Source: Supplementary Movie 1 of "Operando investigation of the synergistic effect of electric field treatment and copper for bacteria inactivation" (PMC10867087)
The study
The authors immobilise Staphylococcus epidermidis on a poly-L-lysine-coated glass chip carrying gold electrodes with curved edges, and use microscopy to examine how electric pulses and copper ions, alone or together, affect the bacteria.

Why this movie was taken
It is the copper-only condition, with 2 mg/L Cu in solution and no electric pulses. It shows a zoomed-in centre portion of one channel between the electrodes. Grey is differential interference contrast (DIC), showing the packed bacteria; red is propidium iodide (PI), a dye that enters cells with a compromised membrane and binds DNA. The two channels are overlaid. The supplied text does not explain the red signal above and below the channel. Yellow circles mark positions chosen by the authors. The printed clocks give the time in seconds of each fluorescent (PI_2) and DIC image; PI_2 runs from 0 to 57.8 s. Scale bar 20 µm.

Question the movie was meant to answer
Does PI staining of the bacteria in the channel change during about one minute with copper alone, and if so in which cells, when and how fast?

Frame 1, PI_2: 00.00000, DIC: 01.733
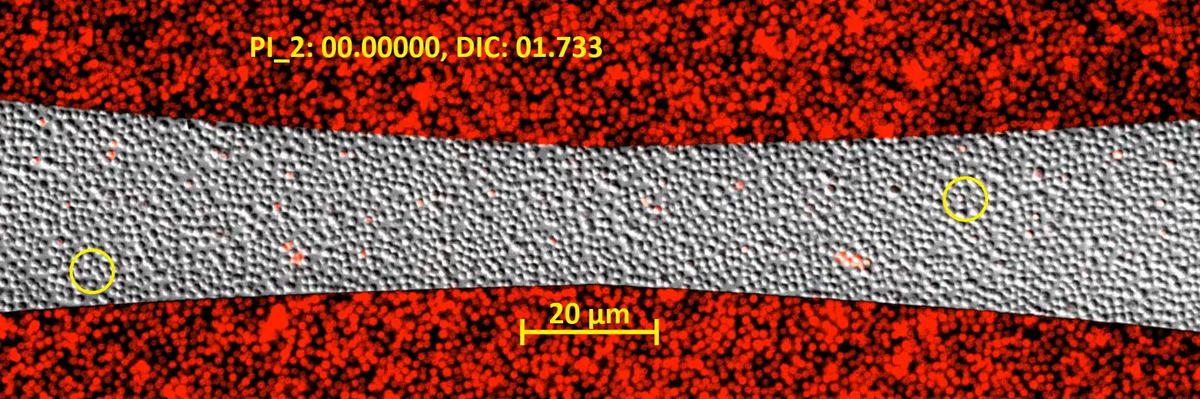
The channel holds a dense, mostly single layer of Staphylococcus epidermidis cocci, each about a micrometre across, often touching as pairs and clusters, as expected of a bacterium that divides in several planes. Poly-L-lysine probably holds them by attracting their negatively charged walls, so individual cells can be followed. A thick, porous peptidoglycan wall surrounds one cytoplasmic membrane, and that membrane is the barrier tested here: while it is intact it excludes the doubly charged PI, and when it is breached PI enters, binds DNA and brightens.

Copper at 2 mg/L is roughly 30 µM. In other bacteria copper attacks iron-sulphur clusters and binds cytosolic enzymes (PMC10233261), which can harm a cell without opening its membrane. With no pulses applied, the movie tests whether copper alone permeabilises cells within a minute.

At time zero nearly all channel cells exclude PI, including every coccus in the circle near the lower electrode; one coccus in the other circle carries a trace of signal, close to the detection limit. A few dozen cells, single or in small groups, are already clearly stained, under 2% of the layer. These were probably damaged during culture or immobilisation, though earlier copper contact, or DNA stuck to the outside of adherent cells (PMC6482146), is possible. Densely packed coccus-sized PI-channel signals cover the electrode regions, suggesting bacteria on the gold, but their cause is unexplained, so they cannot be read as copper damage.

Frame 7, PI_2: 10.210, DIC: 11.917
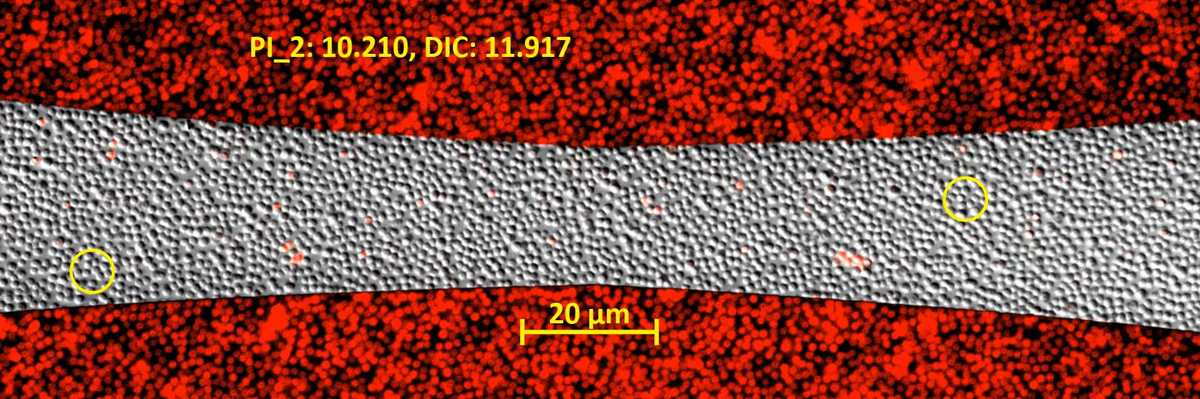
The unstained cocci keep excluding PI through the first 10 seconds, so their membranes still hold as barriers to the dye. The same scattered cells and small groups carry the stain as at time zero and no new cell clearly joins them. The circled group near the lower electrode stays unstained, and the trace in one coccus of the other circle does not grow. The stained cells do not brighten either, which fits dye that had already entered and largely settled on the DNA before recording, rather than membranes opening now.

The cocci also keep their outlines and places in the layer, so none visibly lyses or detaches. This does not mean that copper is inactive: ions may already be binding the wall or entering through the membrane, and in other bacteria copper can poison proteins while the membrane still excludes PI. Such early injury would be invisible here, as would leaks too small or too brief to admit detectable dye.

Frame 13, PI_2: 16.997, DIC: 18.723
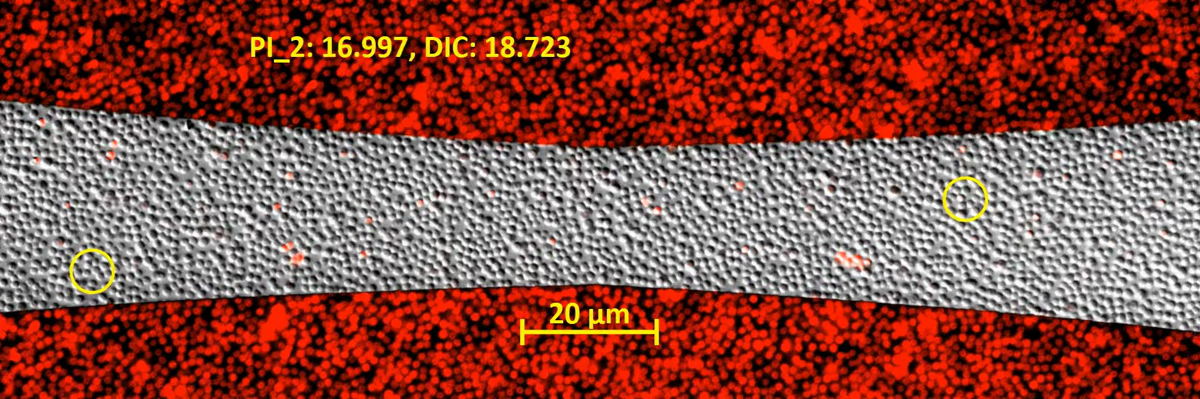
The membrane barrier still holds across nearly the whole layer between 10 and 17 seconds: the unstained cocci exclude PI at this magnification, including those in the circle near the lower electrode, and the stained cells stay about equally bright in images taken roughly every 3.4 seconds. One coccus in that circle is probably just beginning to leak. The study's close-up recording of the same cell, on the same clock, shows a faint trace of PI inside it at 13.6 seconds and a stronger spot at 17, too weak to register in this wider view.

Unstained cocci touching the stained pairs and clusters remain unstained, so membrane failure is not visibly spreading from cell to cell. That fits separate cells, each sealed by its own membrane, with the stained groups probably damaged before recording. No new staining appears along the electrode edges or at the narrow centre either, as expected if dissolved copper reaches the whole layer and no pulse concentrates stress at one place. If copper is already accumulating inside the other cells, it has not opened their membranes enough for detectable PI entry by 17 seconds.

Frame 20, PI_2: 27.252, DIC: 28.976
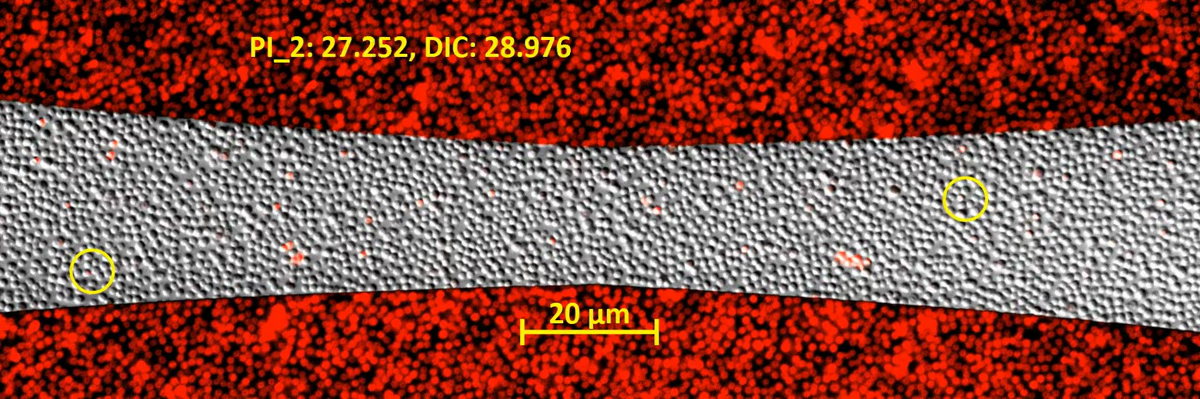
One coccus in the circled group near the lower electrode has lost its membrane barrier: it carries a distinct PI signal from the 20-second image onward, having shown none here at 17 seconds, so dye is reaching its DNA. It stays in place and the cocci touching it still exclude PI, which fits a leak in one cell rather than lysis or a front of damage. The close-up recording of the same cell shows its signal roughly tripling between 17 and 27 seconds, a gradual filling rather than a sudden one, so the opening is probably small. The faint coccus in the other circle is at most slightly stronger, and the cells stained from the start look much the same.

The rest of the layer still excludes PI, so widespread opening at first contact with copper is now unlikely; in the study's pulse recording, by contrast, many cells beside the electrodes stain within about 10 seconds. Slower injury remains possible. In Staphylococcus aureus the chaperone CopZ probably scavenges copper and the pump CopA exports it (PMC10233261). Similar defences, if already present here, could delay damage, whereas making more of them would probably take minutes. The movie cannot show whether copper is being bound, exported or already harming enzymes, nor whether it caused this one leak.

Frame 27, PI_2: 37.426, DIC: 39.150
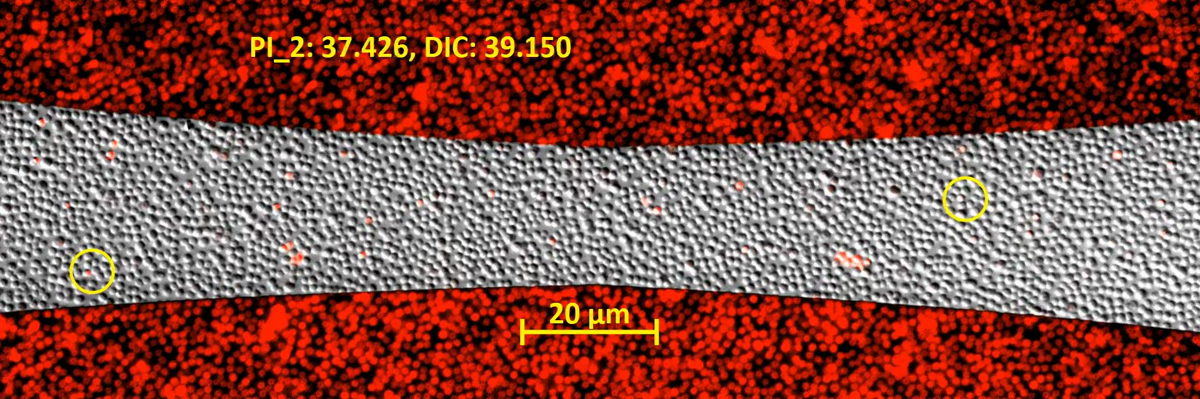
The coccus that began leaking in the circled group near the lower electrode keeps taking up PI between 27 and 37 seconds. Its signal about doubles here over the 31- and 34-second images, and the close-up recording of the same cell shows a steady climb. Dye is therefore still entering through a lasting opening, while free binding sites remain on the DNA. The cell stays in place and its neighbours remain unstained, so the damage is confined to this cell. The coccus in the other circle stays faintly stained, without clear change in this interval.

Elsewhere the dense layer still excludes PI and no other cell clearly joins. So few openings suggest differences between cells: copper may have tipped an already weakened or dividing envelope, but spontaneous failure or earlier injury would look the same. Without an untreated control, copper cannot be named as the cause from this movie.

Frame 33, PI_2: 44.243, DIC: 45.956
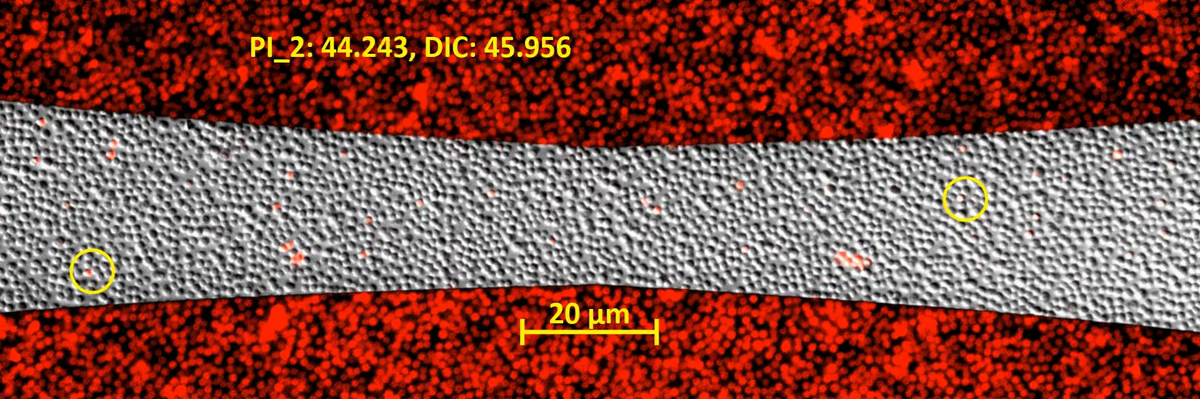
The leaking coccus in the circled group near the lower electrode brightens once more by 41 seconds and then holds at 44, in the same place. PI bound to DNA fluoresces strongly and is largely retained, so the slowing suggests that the accessible DNA is filling with dye or that the leak is narrowing. In the other circle, the coccus that was faint from the start becomes more strongly stained by 41 seconds and stays so. It probably takes in more dye through a leak that existed earlier, although its signal remains weak.

The cocci touching these two cells still exclude PI, and no clear new stained cell appears elsewhere. Several cells stained before recording are visibly dimmer by 41 seconds than at the start. Bleaching or loss of dye could do this, and because they dim while the two circled cells brighten, a general rise in fluorescence cannot explain the uptake. Membrane failure therefore remains rare and confined to single cells. Most membranes have kept their barrier for 44 seconds in copper, although this does not show that those cells are unharmed or still able to grow.

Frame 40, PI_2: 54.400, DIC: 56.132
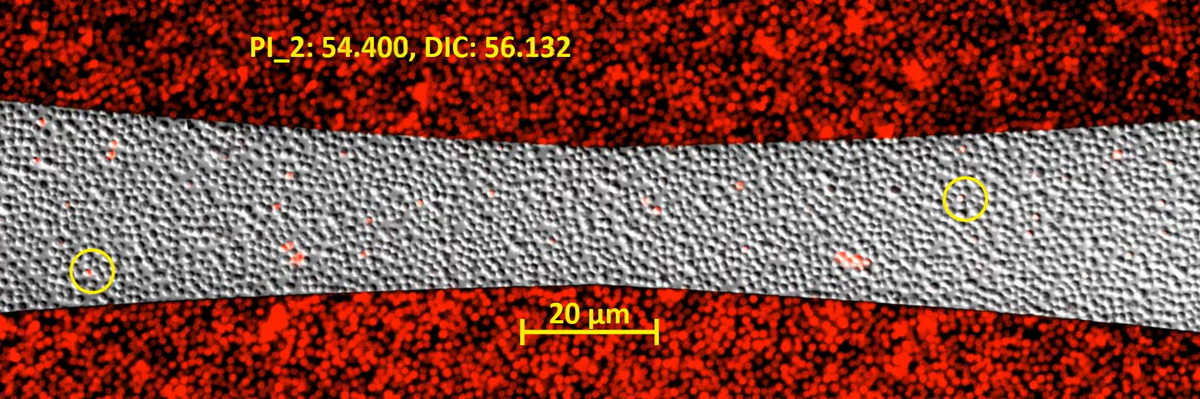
The cocci keep their membranes closed to PI from 44 to 54 seconds, with no distinct new stained cell in the layer. In the circled group near the lower electrode, the leaking coccus stays stained at an almost level brightness, with only a slight further gain in the close-up recording, and its neighbours stay unstained. The coccus in the other circle also holds the level it reached by 41 seconds, so uptake in both has largely settled.

Several of the long-stained cells are dimmer than at the start, and the signal over one electrode has fallen by nearly a fifth, so some bleaching or dye loss is likely. That could hide very weak new entry, but not one as strong as the first circled cell. Counting gives roughly two thousand cocci in the channel, so one clear new opening and one strengthening cell in nearly a minute is about 0.1% at most. Copper at this dose therefore does not rapidly open most membranes. It may still be loading the cells and inhibiting enzymes, or the cells may be binding and exporting it; PI exclusion cannot separate these possibilities.

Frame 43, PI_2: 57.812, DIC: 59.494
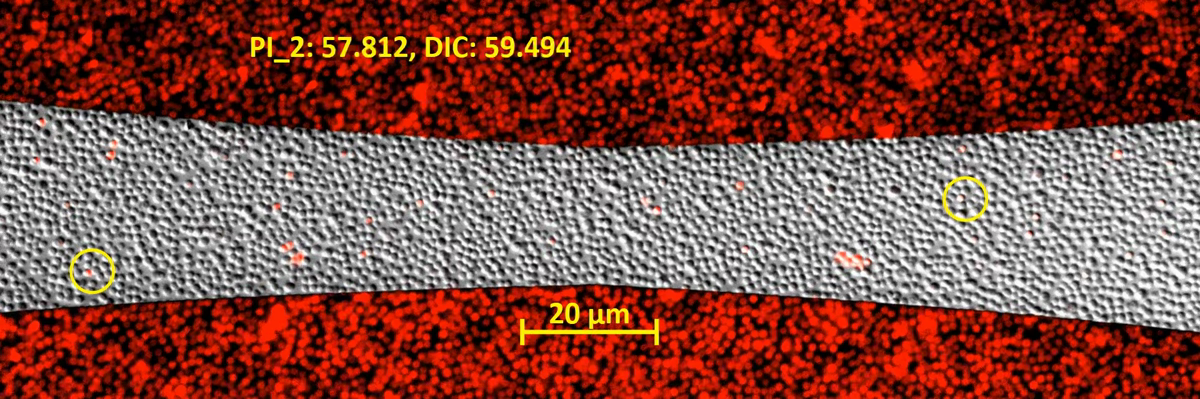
The cocci's membranes end the minute as they were at 54 seconds: no new cell takes up PI, and none visibly lyses or leaves the layer. In the circled group near the lower electrode, the coccus stained since about 20 seconds keeps its dye at a nearly level brightness, and its neighbours still exclude PI. The coccus in the other circle holds its weaker signal.

Over 58 seconds, then, this channel shows one clear new opening, in an isolated coccus after a delay of 14 to 20 seconds, and one faintly stained coccus that strengthened: together about 0.1% of the counted cells at most. That argues against 2 mg/L copper acting as a fast, general membrane disruptor. It fits slow killing: in bulk tests on S. epidermidis, two hours in 1 mg/L copper alone gave only about 0.5 to 0.6 log removal (PMC12624728). The remaining cocci may still be taking up copper and suffering enzyme damage. If so, copper could matter more once something else opens the membrane and lets more ions in, as the authors of that work propose for electric fields, but this movie cannot test it. Nor does PI exclusion show that these cells would survive: that needs growth measurements and longer exposure.

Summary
*Staphylococcus epidermidis* cocci, probably held to the chip by charge, form a dense layer in which each cell's membrane decides whether PI reaches its DNA. At time zero, nearly all channel cells exclude PI; a few dozen, under 2%, are already stained, probably from earlier damage. Through 17 seconds in copper no new uptake is visible at this magnification. By 20 seconds one coccus in the circled group near the lower electrode has lost its barrier; the study's close-up of the same cell shows the first trace of dye at 13.6 to 17 seconds. It brightens in place until about 41 seconds and then nearly levels off, while its neighbours exclude dye. A coccus in the other circle is faint from the start and strengthens by 41 seconds. No cell visibly lyses or detaches, and several long-stained cells dim. Copper can injure bacterial enzymes without opening membranes, and staphylococci can bind or export it, but the movie shows neither harm nor defence inside these cells.

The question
PI staining changes very little. One circled coccus near the lower electrode takes up dye: absent here at 17 seconds, distinct at 20, about twice as bright at 34 and close to its final level by 41. In the close-up it reaches half its final signal at roughly 28 seconds, so filling takes tens of seconds. The other circled cell strengthens weakly and its start cannot be timed. Among roughly two thousand cocci, that is one or two, about 0.05 to 0.1%.

The movie clearly answers whether rapid, widespread permeabilisation occurs in this channel: it does not. It also shows which cell opens and, with the close-up, roughly when and how fast. Weak leaks could be missed, and images are about 3.4 seconds apart. The authors' legends identify the circled cells as damaged, but without an untreated control the rare uptake cannot be assigned to copper from this movie.

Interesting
First, some cocci stained from the start sit in tight groups amid unstained cells. Sister cells may share a weak envelope or old injury, or damaged cells may clump. Grouping is clear, its cause uncertain. Lineage tracking before copper exposure, with a spatial clustering test, would separate these.

Second, the newly opened coccus fills over about 30 seconds, whereas in the study's pulse recording many cells beside the electrodes are stained within about 10 seconds. A small or slowly widening leak would explain the slower filling, but one cell is little evidence. Faster imaging of many such cells, and a second dye added later, could show how large the opening is and whether it stays open.

Third, several cocci stained before recording lose signal, some more than half, mostly between 20 and 41 seconds as far as the images resolve, and the signal over one electrode falls by about a fifth. Bleaching, slow loss of dye or DNA, or a focus change are all possible. Imaging the same cells with fewer exposures, with and without copper, would separate these.

